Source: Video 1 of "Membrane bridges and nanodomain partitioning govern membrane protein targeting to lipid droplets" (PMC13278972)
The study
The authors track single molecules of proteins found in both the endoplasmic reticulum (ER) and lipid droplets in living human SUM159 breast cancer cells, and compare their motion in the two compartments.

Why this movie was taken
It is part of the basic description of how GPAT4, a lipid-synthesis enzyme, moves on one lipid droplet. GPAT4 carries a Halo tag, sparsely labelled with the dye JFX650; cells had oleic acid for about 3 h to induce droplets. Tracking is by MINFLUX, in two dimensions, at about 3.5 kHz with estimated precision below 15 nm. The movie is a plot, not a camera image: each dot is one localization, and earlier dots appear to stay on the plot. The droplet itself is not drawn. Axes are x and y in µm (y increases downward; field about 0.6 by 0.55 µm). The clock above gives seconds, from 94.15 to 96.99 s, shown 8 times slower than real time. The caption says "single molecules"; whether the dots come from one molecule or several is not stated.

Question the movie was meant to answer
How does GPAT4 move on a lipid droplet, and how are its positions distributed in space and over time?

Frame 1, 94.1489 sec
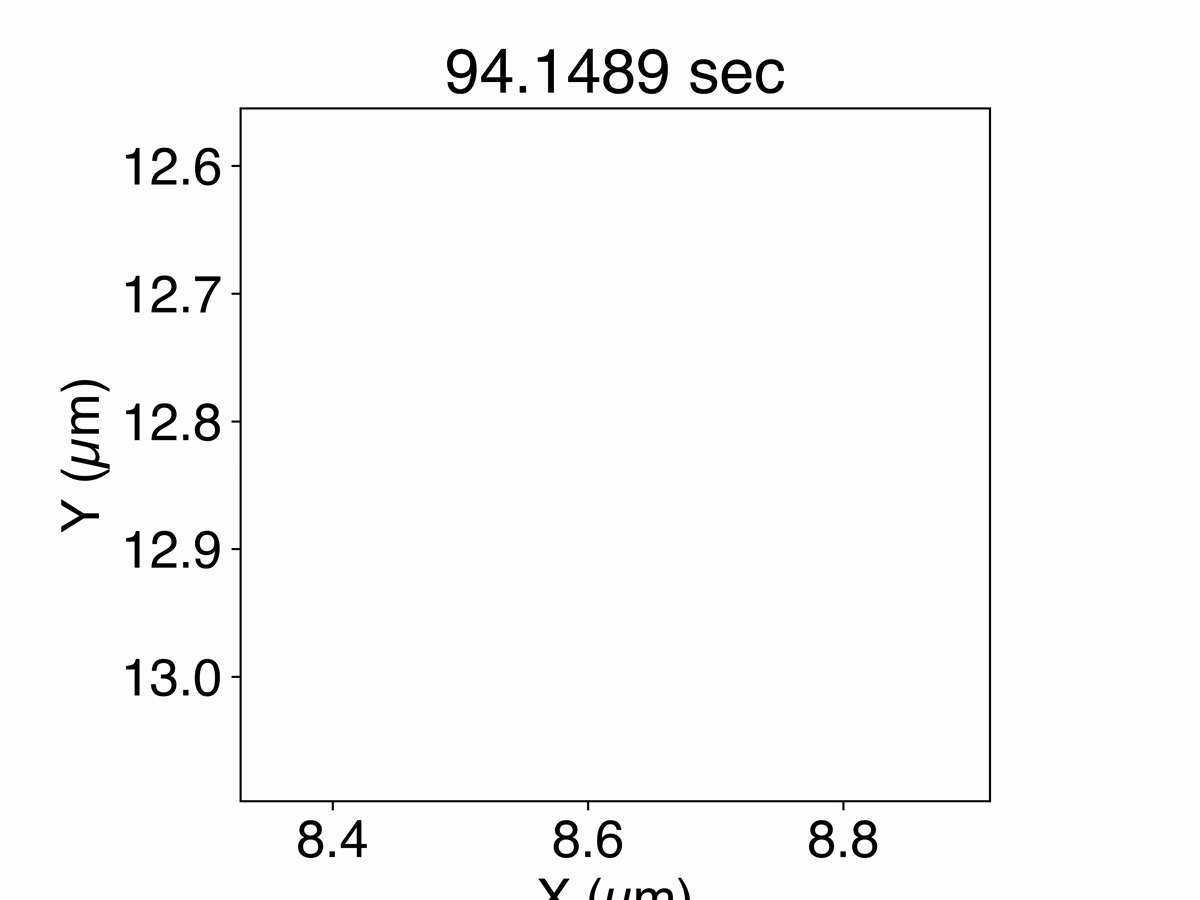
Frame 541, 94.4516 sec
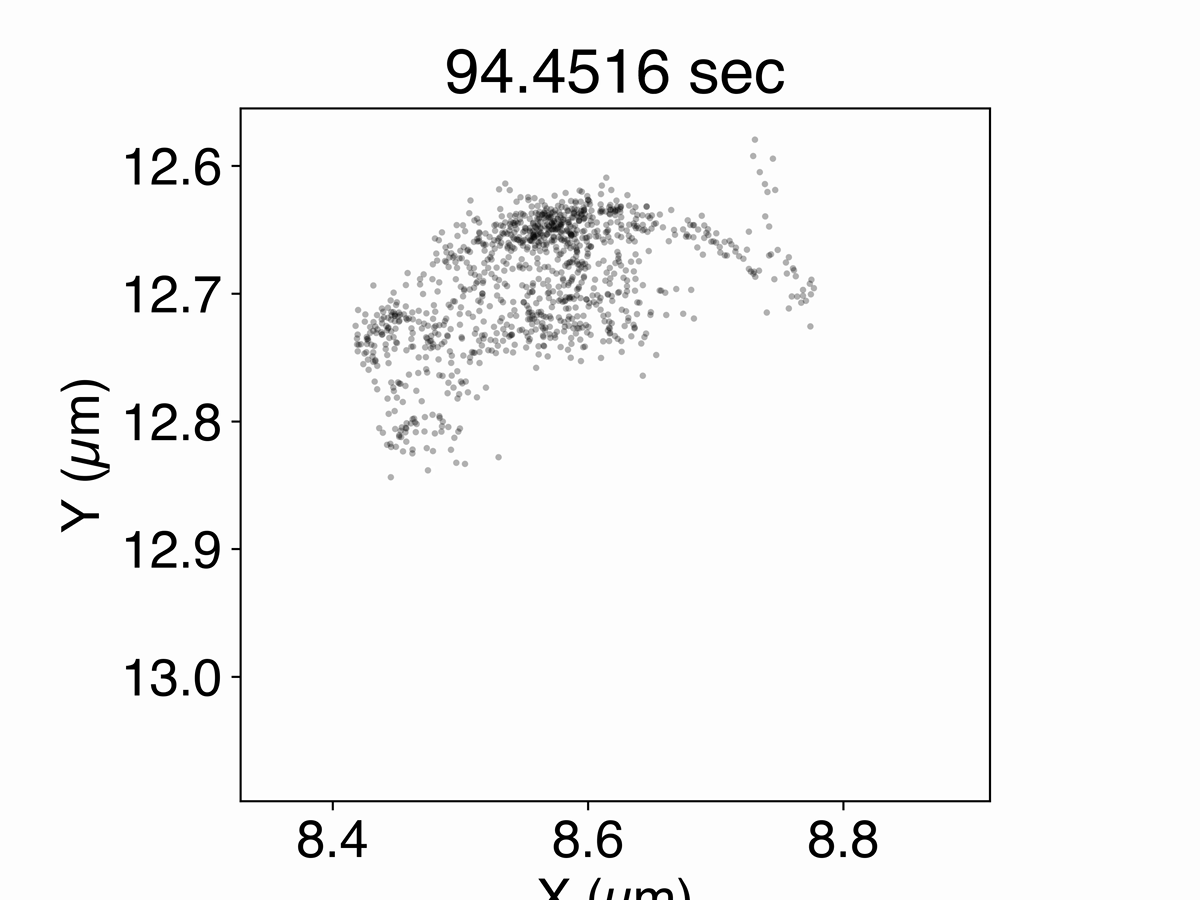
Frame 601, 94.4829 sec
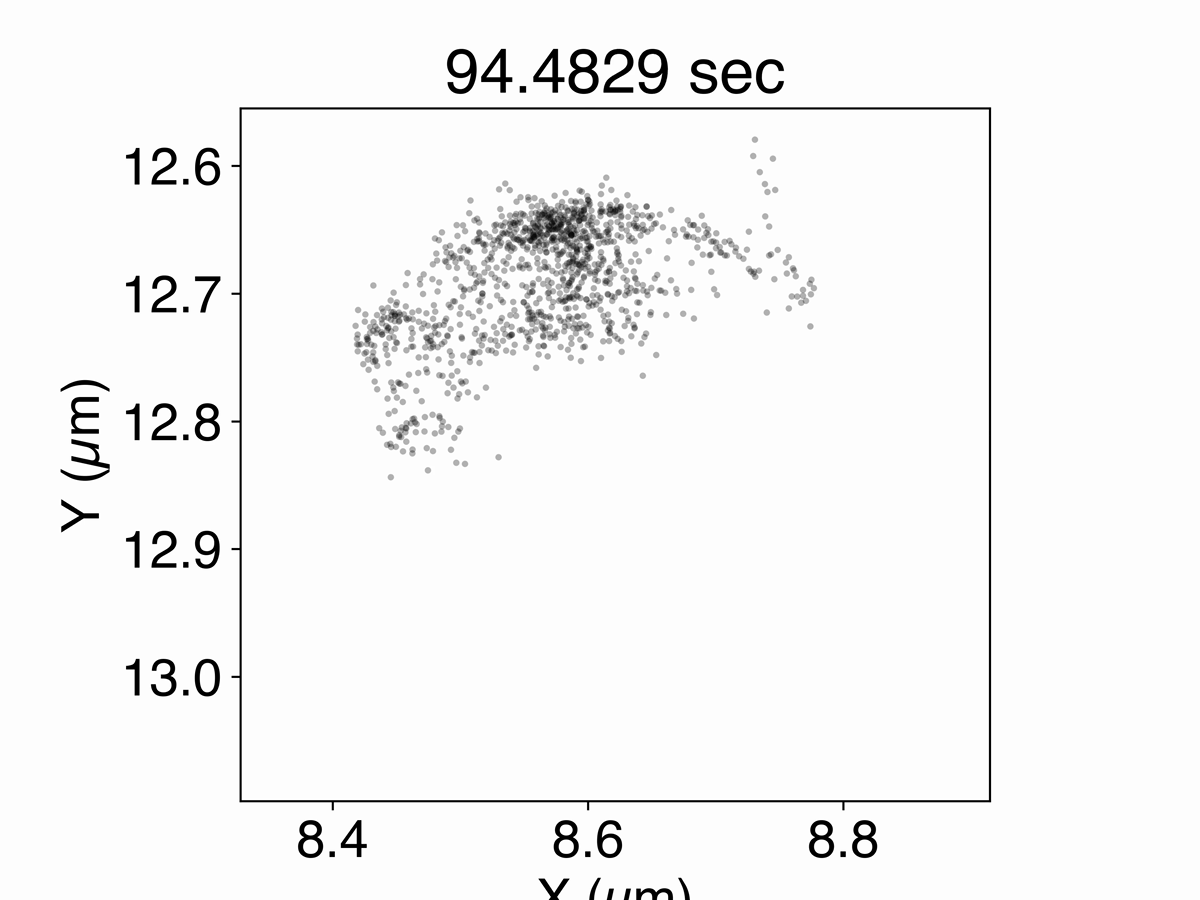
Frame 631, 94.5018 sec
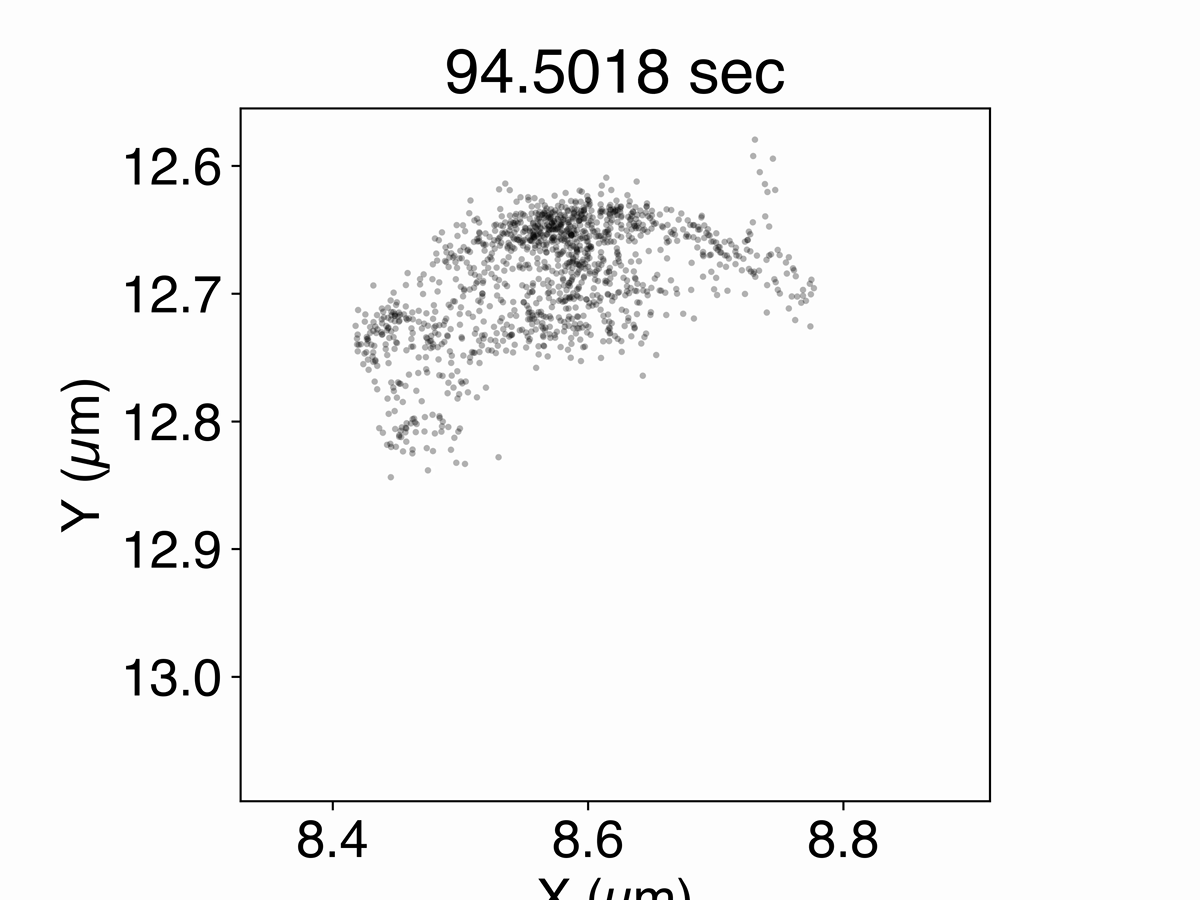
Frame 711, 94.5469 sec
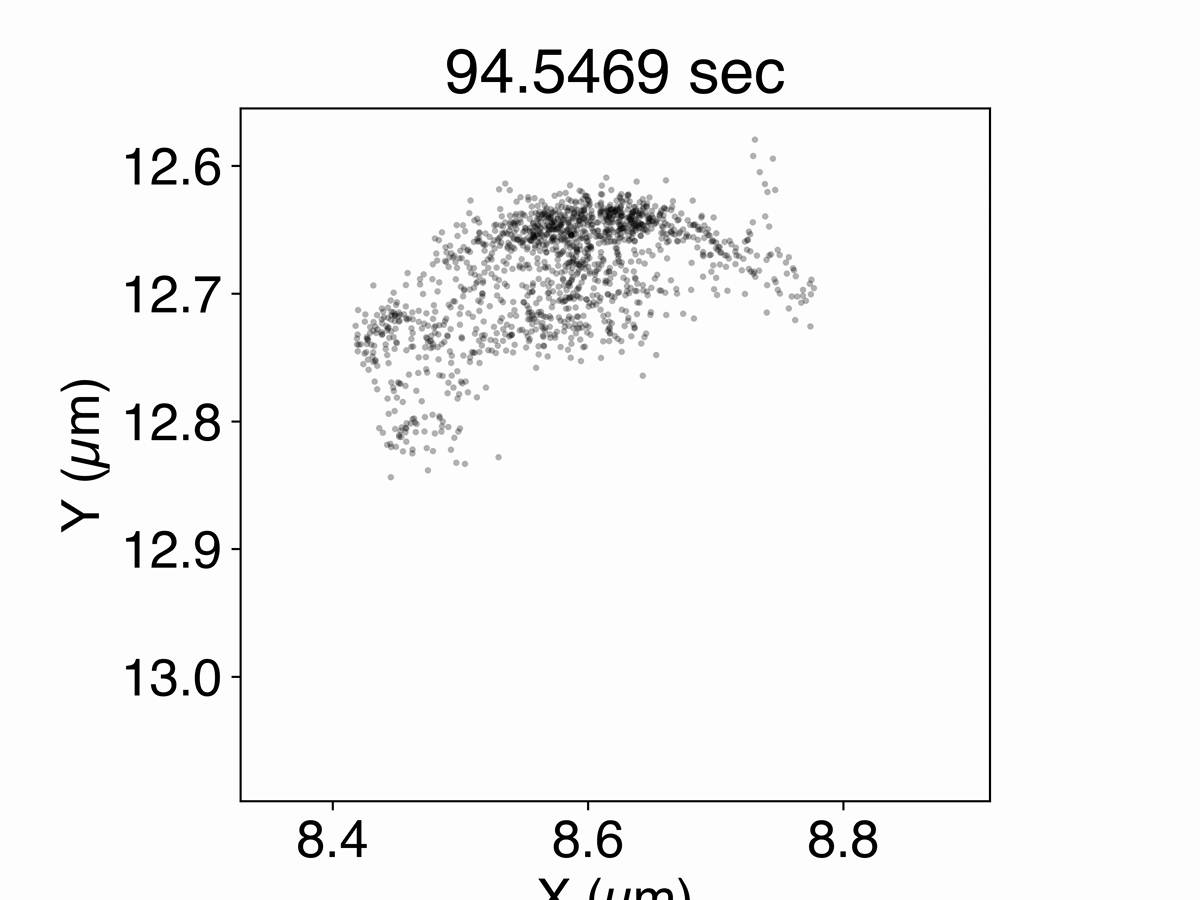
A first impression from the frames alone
The rate at which positions arrive varies more than twofold with place and may encode the hidden third dimension. Seen: comparing printed clocks at nearly equal frame intervals, about 132 frames take 53 ms during the first pass along the narrow arc and 46 ms during the run into the bottom strip. They take about 75 ms at the top (95.41-95.56 s), 95-108 ms over the face patch and 124 ms in part of the lower-left stay (95.89-96.02 s). The fastest stretches include the thinnest trails along the outline and the slow ones include the broader patches. Inference: if each frame adds a fixed number of localizations, the rate tracks dye brightness. A dye at the edge-on rim near the focal plane should reach its photon target sooner than one on the upper or lower surface. The two-dimensional record could then give a rough distance from focus. Dot density would also be a biased map of dwell time, underweighting places where the dye is dim, which matters for mapping nanodomains from point density.

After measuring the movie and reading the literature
MINFLUX sampling speed partly follows position on droplet
While one GPAT4 molecule was followed on one lipid droplet, the microscope usually took longer per position when the molecule lay nearer the droplet's middle (24 of 29 tenth-of-a-second windows), perhaps because the dye was out of focus there, but the speed also changed about 1.6-fold at one unchanged spot, so the timing is not shown to be a depth gauge.

The movie draws one GPAT4 molecule wandering over a lipid droplet about 0.45 µm across; the paper shows the same track as one connected line in Fig. 1d. The first reader noticed that the clock advances unevenly.

That is real. Every 8 frames add 16 dots regardless of elapsed time, so the clock reads out localization rate. The quoted intervals reproduce. The average time per localization runs from 150 µs, a value that recurs like a floor, to 644 µs.

The rate follows place in part. Sixteen localizations take 6.7 ms near the middle and about 4.4 ms at the rim. Intervals shorten outward in 24 of 29 tenth-second windows, and 10 of 12 inward excursions are slower than their flanks. The link is instantaneous and survives removal of slow trends. But it is 13 of 13 windows before 95.4 s and only 11 of 16 after, and the later half alone is not significant. One lower-left box takes 6.5 ms and shortly afterwards 4.0 ms. Steps close in time but apart in space agree better than revisits to one place. Place is not the whole story.

The cause is untested. The photon counts, axial calibration and 3D tracks it needs are not in the movie. This kind of MINFLUX repeats its pattern until enough photons arrive, so a dimmer dye is sampled more slowly. A dye over the droplet's middle lies above or below the equator and should be dimmer if focus is near the equator. The sign and size fit. Yet a symmetric sphere explains 26% of the variance, and a two-surface model reaches 59% where shifted data reach up to 50%. Radial narrowing, an independent but weak sign of edge-on membrane that does follow radius, does not follow the interval. Dye photophysics, orientation or focus drift remain open. "Encodes the hidden third dimension" is too strong.

The warning about density maps is right in direction and small here. The face patch holds 15.3% of dots and 18.6% of time, the bottom strip 3.7% and 2.1%. In 100-ms segments like the authors', dense areas with and without time weighting overlap by a median of 92%. Weighting would strengthen the face patch, not erase it.

The paper shows only pooled intervals and leaves organelle geometry open. Photon-limited timing is published (PMC12618476). What remains is one instance, on one track, of known principles.

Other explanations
1. Time-varying dye output (photophysics, or a second emitter nearby during fast runs). For: same-box change 6.5 to 4.0 ms; autocorrelation 0.44 at 12 steps; place relation absent or reversed in the windows from 96.25 to 96.55 s. Against as sole cause: zero-lag link after high-pass. Contributes: 0.65.
2. Unequal dots per frame or repeated frames. Rejected: <0.02.
3. Fast motion puts the dye off the donut centre and brightens it. For: dt vs speed -0.30, but speed contains dt. Against: dt vs step length -0.03; fastest steps have the smallest spread. About 0.1.
4. Chance overlap of slow drift with the route. For: second half p 0.20. Against: high-pass, 24 of 29 windows. About 0.1.
5. Dye orientation, refraction by the droplet or background changing with radius. Would also follow radius; not separable here. About 0.3 as an important contributor.
6. Focus or stage drift. Not testable from the plot; could give the slow part.

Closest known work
Nearest: PMC12618476 (opened): time-to-localization is a photon-limited, digitised cycle count plus overhead. Same mechanism, flat supported bilayers. What is left as new is only that, on one droplet track, this interval varies with projected position.
PMC12224226 (opened): 3D MINFLUX of lipids on silica spheres with sphere fits and interval-against-time display; passages read do not relate interval to depth.
PMC12783130 (opened): simulator; collected photons scale with excitation and pinholed detection. Implies the effect, no droplet.
PMC7935904 (opened): base instrument and tracking rates; no interval map in passages read.
PMC7822951 (abstract only): SIMPLER, photometric depth in TIRF; same idea, different optics.
PMC13278972 (source, opened): pooled intervals only.

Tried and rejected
Unequal dots or duplicated frames: rejected. Speed as cause: not supported. Two-hemisphere model: too flexible to accept. Spread anisotropy as a depth cue: sees radius weakly (r=-0.19), does not follow interval (r=0.07). Total within-step spread rises slightly with interval (high-pass r=0.14, p=0.007), as longer steps would give by diffusion; not informative.
Large nanodomain bias: not found. Whole-track count and time maps correlate 0.98 and share 92% of top-decile bins; time/dot ratio face patch 1.21, lower-left 1.10, top arc 0.93, bottom strip 0.57. In 29 segments of 100 ms, half-maximum areas with and without time weighting overlap by a median 0.92 (Jaccard, minimum 0.70). Made from 16-localization means, so it tests the idea, not the authors' exact contours. A check was a failed script.

